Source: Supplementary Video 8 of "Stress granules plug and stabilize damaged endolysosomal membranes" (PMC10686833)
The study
The authors damage the membranes of endolysosomes in human cells, mainly macrophages derived from induced pluripotent stem cells, and ask how stress granules (condensates of RNA and protein in the cytoplasm) relate to that damage. They combine live imaging with artificial vesicles, simulations and tuberculosis infection.

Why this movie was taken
It is the higher time resolution version of their live recordings of macrophages treated with 1 mM LLOMe, a compound that is processed in lysosomes into a membrane-breaking polymer. Magenta is G3BP1-GFP, an RNA-binding protein of stress granules. Green is GAL-3-RFP (galectin-3), a cytosolic lectin that binds lysosomal sugars exposed only when the membrane is damaged. Single panel, one optical section of 150 nm, super-resolution microscope, 1 s per frame; the printed clock runs from 00:00 to 01:39 (min:s). The matching figure says imaging was after 2 min of LLOMe, so 00:00 is probably not the moment of drug addition, but this is not stated for the movie. Scale bar 2 µm.

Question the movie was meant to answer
How do the G3BP1 and GAL-3 signals behave over time in LLOMe-treated macrophages, and how do they relate to each other in place and timing?

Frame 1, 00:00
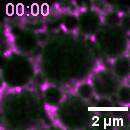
This is the cytoplasm of a human macrophage packed with round vacuoles, from under 1 µm to about 2.5 µm across. They are probably swollen endolysosomes, although no lysosomal marker is shown to prove it. An intact endolysosome keeps its acid, its hydrolases and the sugar-coated inner face of its membrane sealed away from the cytosol. LLOMe is converted inside it into a membrane-breaking polymer. Once a hole is large enough, cytosolic galectin-3 can enter and bind those sugars, so local GAL-3 reports exposed lumen. G3BP1 normally disperses through the cytosol and, when unfolded by free mRNA, gathers RNA and protein into stress granules. The experiment asks whether such condensates form at the damaged membrane, and whether before or after galectin-3 arrives.

At this moment the vacuole membranes seem largely closed to both proteins: G3BP1 is excluded from the lumens, and GAL-3 is faint and diffuse, with no bright ring or patch on any vacuole. G3BP1 is already uneven, with bright spots and strips wedged between vacuoles, several touching their edges. Some are probably early condensates, since the drug may have been present for about 2 min, but cytosol squeezed into narrow gaps could look similar. One frame cannot separate these.

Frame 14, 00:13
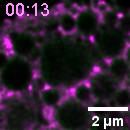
The large vacuole at the lower left, partly cut by the frame edge, is losing its clear lumen. G3BP1 inside its outline roughly doubles between 00:03 and 00:13 and the outline blurs, while GAL-3 there stays diffuse. Either cytosol is entering through a hole that exposes too little luminal sugar for galectin-3 to show, or the vacuole's cap is sliding out of this thin section and cytosol is coming into view. The slow onset, and the widening of the vacuole above it from about 1.2 to 1.4 µm, suit a shift of the vacuoles through the section at least as well.

The other vacuoles stay round and dark, without a GAL-3 ring or patch, while G3BP1 between them rearranges within seconds. Beside a small vacuole above the central one, a short G3BP1 rod gives way to a V, then from about 00:07 to a thin crescent cupping its lower edge. Along the central vacuole's lower flank, the G3BP1 strip now looks more like separate spots. Soft, mobile condensates wetting membranes would do this, but cytosol reshaped by jostling vacuoles could look similar, so new condensation at damage sites is not yet shown.

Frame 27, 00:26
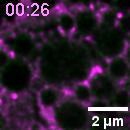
The lower-left vacuole is now largely replaced by cytoplasm-like, grainy G3BP1, three to four times its level at the start, although G3BP1 elsewhere is dimming. No GAL-3 ring or patch appears there, so nothing reports exposed luminal sugar. Quiet filling through a small hole and loss of the vacuole from this thin section both remain possible. The central vacuole and its other neighbours stay round and dark, also without visible galectin-3 recruitment.

G3BP1 keeps redistributing along their borders. The most sustained change is at the lower right of the central vacuole, where G3BP1 spots give way from about 00:20 to a bright strip in the cleft with its neighbour, still present at 00:26. Soft condensates merging and spreading along the membranes would do this, though cytosol drawn into the cleft could too. Elsewhere G3BP1 is less stable: the patch between the two small lower vacuoles loosens by 00:17 and is compact again by 00:22, the spot above one of them is lost, and the elongated cluster at the left shrinks. The crescent under the small upper vacuole opens, re-forms and is two arms by 00:26. Loss could mean dissolving or leaving this section.

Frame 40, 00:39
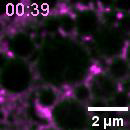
G3BP1 bodies at two vacuole junctions are being remodelled rather than newly made, still without a visible galectin-3 ring or patch. Both sites already held G3BP1 about this bright at 00:00, and the total beneath the small lower-left vacuole is unchanged. There a diffuse wedge turns grainy around 00:32, then from 00:35 draws into a compact mass against the vacuole's underside. In the cleft beside the central vacuole, the strip withdraws into a compact body with a fainter tail. Soft condensates could round up this way under surface tension while still wetting the membranes, although squeezing or material entering the thin section could contribute.

Other G3BP1 is less stable: a spot under the large left vacuole stretches into a streak, then largely disappears there by 00:39, and one arm of the former crescent fades.

The space of the lower-left vacuole now matches ordinary cytoplasm in G3BP1 and has gained no GAL-3 structure. The other vacuoles remain round. If the condensates mark damage, the holes are too small or too brief for detectable galectin-3 binding, but the frames do not show the holes themselves.

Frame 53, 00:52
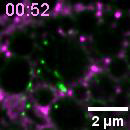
GAL-3 now appears abruptly: none at 00:47, then at 00:48 many bright puncta at once, along the lower-left flank of the central vacuole, around the small vacuole below it and along the borders of the surrounding vacuoles. Galectin-3 is probably drawn from the cytosol onto newly exposed luminal sugars, so membranes there have likely opened widely enough to admit it. Discrete puncta, not full rings, suggest local tears or small ruptured vesicles. Already-labelled vesicles entering this thin section could also look sudden, and the puncta are most numerous in their very first frame.

By 00:52 they are fewer, and a bright GAL-3 cluster sits at the central vacuole's lower edge, touching G3BP1 spots but largely separate from them. G3BP1 there had spread into a diffuse wedge by 00:43, then became spotty as GAL-3 appeared, with brief overlap at 00:48. The G3BP1 mass under the small vacuole and the one in the cleft both precede GAL-3 and persist, with only a few GAL-3 puncta against the first at 00:49 and 00:50. G3BP1 gathering therefore did not need visible galectin-3, though smaller, earlier leaks remain possible. The central vacuole and its near neighbours stay dark inside, so any damage to them is limited or resealed.

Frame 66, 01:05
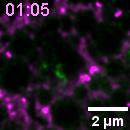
The burst of GAL-3 was brief. Most puncta fade or leave this section by 00:58, including the bright cluster at the central vacuole's lower edge, which overlaps G3BP1 at 00:53 and is a single spot next to it at 00:54 and 00:56. In the same study's slower recordings, GAL-3 on damaged vacuoles lasts minutes, so small labelled vesicles moving through the thin section now seem at least as likely as the fresh local recruitment I favoured. A curved GAL-3 strip persists with little G3BP1 on it. It lies inside the outline the central vacuole had at 00:45, perhaps damaged membrane folded inward.

The central vacuole is also narrowing: its right wall has moved inward by about 0.2 µm since 00:52. It may be losing volume through a leak, or its profile may be changing as it shifts through the section. G3BP1 occupies the widened gap, forming a strip along that flank from 00:58. In the cleft below, a second G3BP1 body forms beside the lasting one around 00:54 and is larger and brighter by 01:05; from 01:01 a G3BP1 patch moves toward it and may fuse with it, as liquid-like condensates do. These bodies carry no detectable GAL-3. Plugging of small holes is compatible with this, though no frame shows a hole or a seal.

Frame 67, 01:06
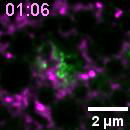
The central vacuole has probably ruptured. Within one second the lone GAL-3 strip is joined by a bright, branching GAL-3 patch running from the vacuole's upper left down to its base, with weaker haze reaching across the rest of the lumen. Galectin-3 entering through a large opening and binding luminal sugars on torn or folded membrane would produce this. The patch includes the site of the strip, which therefore looks more like an early damage site. Tissue away from this vacuole barely moves, so a focus jump does not explain it.

G3BP1 enters in that same second, its signal across the former lumen rising about threefold, so at this frame rate neither protein can be placed first inside. A dense G3BP1 body also appears just outside the GAL-3 patch. One second is short for a condensate to grow from nothing, so pre-formed material was probably pulled in. At the same moment the grainy G3BP1 at the lower left, where a vacuole used to be, loses more than half its signal, perhaps because cytosol was drawn away or pushed out of the section. The two cleft bodies shift but stay distinct, and these G3BP1 bodies, present before the burst, did not prevent it.

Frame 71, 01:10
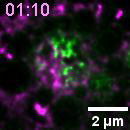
The central vacuole has exchanged its lumen for cytosol. G3BP1 across the former lumen is about four times its 01:05 level by 01:08 and then holds, settling mainly in the spaces between GAL-3 clumps rather than on them. Total GAL-3 is near its maximum by 01:07; what follows is reorganisation, as haze in the upper lumen sharpens into bright clumps by 01:10. Galectin-3 cross-linking sugars on crumpled membrane could do this. The round dark lumen is gone except for small gaps, yet the filled area is still about as wide as the old vacuole, so rupture with cytosol flowing in fits better than collapse, and better than a labelled membrane merely tilting into this section.

The two cleft bodies shift inward at 01:07, one G3BP1 body lies at the vacuole's base at 01:08, and the cleft is then empty. They may have been dragged toward the lower-left flank, where G3BP1 now gathers beside GAL-3, although dispersal or leaving the section is possible. The right-flank G3BP1 strip also fades, so this G3BP1 did not hold the vacuole together.

GAL-3 haze in the lower-right neighbour about doubles from 01:06, and a third vacuole, at the right edge of the field, begins to brighten from 01:09, so further leaks may be starting almost together.

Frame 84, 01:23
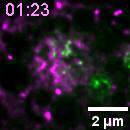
Cytosol and G3BP1 hold the space of the ruptured central vacuole, while its lower-right neighbour is now probably leaking too. After the rapid entry, G3BP1 in the former lumen climbs more slowly, by about a quarter since 01:10. Along the left side it concentrates into brighter, branching strands around small dark pockets, more like condensation on membrane remnants than simple filling. G3BP1 overlaps some remaining GAL-3 clumps. GAL-3 there holds until about 01:18, then loses about a quarter of its mean signal by 01:23; since GAL-3 brightens next door, general bleaching is unlikely to be the whole cause, and labelled membrane may be dispersing or leaving the section.

In the neighbour, GAL-3 haze sharpens into spots from about 01:14, then a partial ring. It rose over some ten seconds instead of one, suggesting a smaller opening, with little G3BP1 there. The vacuole at the right edge of the field brightens with GAL-3 in the same way, also without G3BP1, so leakage is not confined to one neighbour.

At the base of the central vacuole, a G3BP1 body rounds up and by 01:23 is almost separate from the strand, while the mass under the small vacuole compacts and shifts away, both liquid-like behaviours.

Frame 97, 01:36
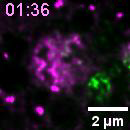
The ruptured central vacuole is settling into a G3BP1-rich remnant, with no sign of a restored dark lumen. Its branching G3BP1 strands keep nearly the same layout for 13 s while the bodies outside it move about, so they are probably held on membrane remnants or are less fluid than those bodies. GAL-3 there keeps fading and is close to background, leaving weak patches partly overlapped by G3BP1.

The lower-right neighbour does the opposite. Its total GAL-3 gains only about a tenth, but the label concentrates: the spots brighten into clumps and an arc on the upper and right sides, while the lower side stays faint. Galectin-3 continuing to bind or cross-link exposed sugars would do this. It stays roughly round and gains no obvious G3BP1 coat, so strong GAL-3 does not require local G3BP1 enrichment, at least within this section and time. A faint small GAL-3 ring also appears from about 01:31 between it and the GAL-3-positive vacuole at the right edge.

Elsewhere, G3BP1 remains in compact bodies. The one from beneath the small vacuole fades at 01:33, is missing at 01:34 and a similar body is back nearby at 01:35, so brief losses probably reflect movement through the thin section rather than dissolution. The body at the central vacuole's base touches the strand again and flattens against it.

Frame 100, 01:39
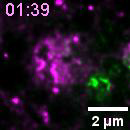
The ruptured central vacuole stays a G3BP1-rich remnant to the end. Its main strands and the dark pocket between them hold for another 3 s, while the loose bodies outside keep changing, which supports a membrane-held or stiffer scaffold. At its edges G3BP1 keeps changing shape: a tailed patch at the upper right becomes a compact spot by 01:37, and the body at the base shrinks and shows a narrow gap from the strand by 01:38. A similar gap at 01:23 closed again, so this looks like repeated contact and release rather than a final separation. Farther below, another body stretches, appears as two dimmer spots at 01:38, then a streak, either splitting or tilting through the thin section.

The lower-right neighbour is essentially unchanged, with bright GAL-3 clumps on its upper side, a faint lower side and no G3BP1 coat. Overall, G3BP1 bodies lie at vacuole borders before visible GAL-3, and G3BP1 entered the central vacuole within the same second as the GAL-3 burst and stayed after GAL-3 faded, but this movie does not show it sealing a hole.

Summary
Intact endolysosomes hide their luminal sugars from the cytosol. LLOMe polymer breaks the membrane, letting galectin-3 bind those sugars, while G3BP1 gathers RNA and protein into condensates. G3BP1 bodies already lay at vacuole borders at 00:00 and kept remodelling to 00:47 without distinct GAL-3. Meanwhile G3BP1 replaced a lower-left vacuole, again without GAL-3; it either filled quietly or left the section. GAL-3 puncta appeared at 00:48 and mostly vanished by 00:58, leaving a strip inside the central vacuole's former outline while that vacuole narrowed. At 01:06 GAL-3 burst through the vacuole within one second, and G3BP1 entered in the same second, reaching about four times its earlier level by 01:08. This fits rupture with the lumen exchanged for cytosol. The cleft bodies left their place. GAL-3 held until about 01:18, then faded to 01:36, while G3BP1 strands stayed almost fixed. The lower-right neighbour and a vacuole at the right edge probably leaked too, gaining GAL-3 over some ten seconds without a G3BP1 coat.

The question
The movie answers this partly. G3BP1 bodies touch vacuole borders before visible GAL-3 (00:00 to 00:47) and persist without GAL-3 on them while it labels the opposite flank (01:05). Inside the central vacuole, a GAL-3 strip comes first, but at the rupture both proteins enter within the same second (01:06), so their order there is unresolved. They then occupy mostly different places, and G3BP1 remains as GAL-3 fades (01:39). The neighbours gain GAL-3 without obvious G3BP1 enrichment. The two proteins are therefore close but mostly separate, with no fixed order. Whether damage nucleates the condensates, and whether they plug holes, remains unresolved: the movie has no untreated period, hole marker or G3BP1-deficient comparison, and one thin section misses neighbouring depths. Other work has seen stress granules away from damaged lysosomes and suggests roles beyond plugging (PMC11649789).

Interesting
First, two adjacent vacuoles end in opposite states: G3BP1-rich with fading GAL-3, and GAL-3-rich without G3BP1 (01:39). Supplementary Video 3 shows both fates over minutes: a vacuole bearing a G3BP1 body gains G3BP1 as its GAL-3 falls, while a ring-labelled one gains none. Hole size or exposed RNA-binding surface might decide this. The difference is clear, its cause uncertain. Fast volumetric imaging with differently sized cytosolic tracers could test it across many vacuoles.

Second, G3BP1 strands in the remnant stay fixed while outside bodies keep moving. They may be anchored to membrane debris or less fluid. I am fairly confident of the stability, not the mechanism. Photobleaching recovery of strands versus free bodies, with a membrane label, would separate these.

Third, G3BP1 replaced the lower-left vacuole between about 00:03 and 00:39 without any GAL-3 structure, unlike the one-second rupture of its neighbour. A leak too small for galectin-3 to show should also admit little G3BP1, so movement out of the thin section may be simpler, and my confidence in a leak is low. Volumetric imaging with a membrane label and a luminal tracer would decide.

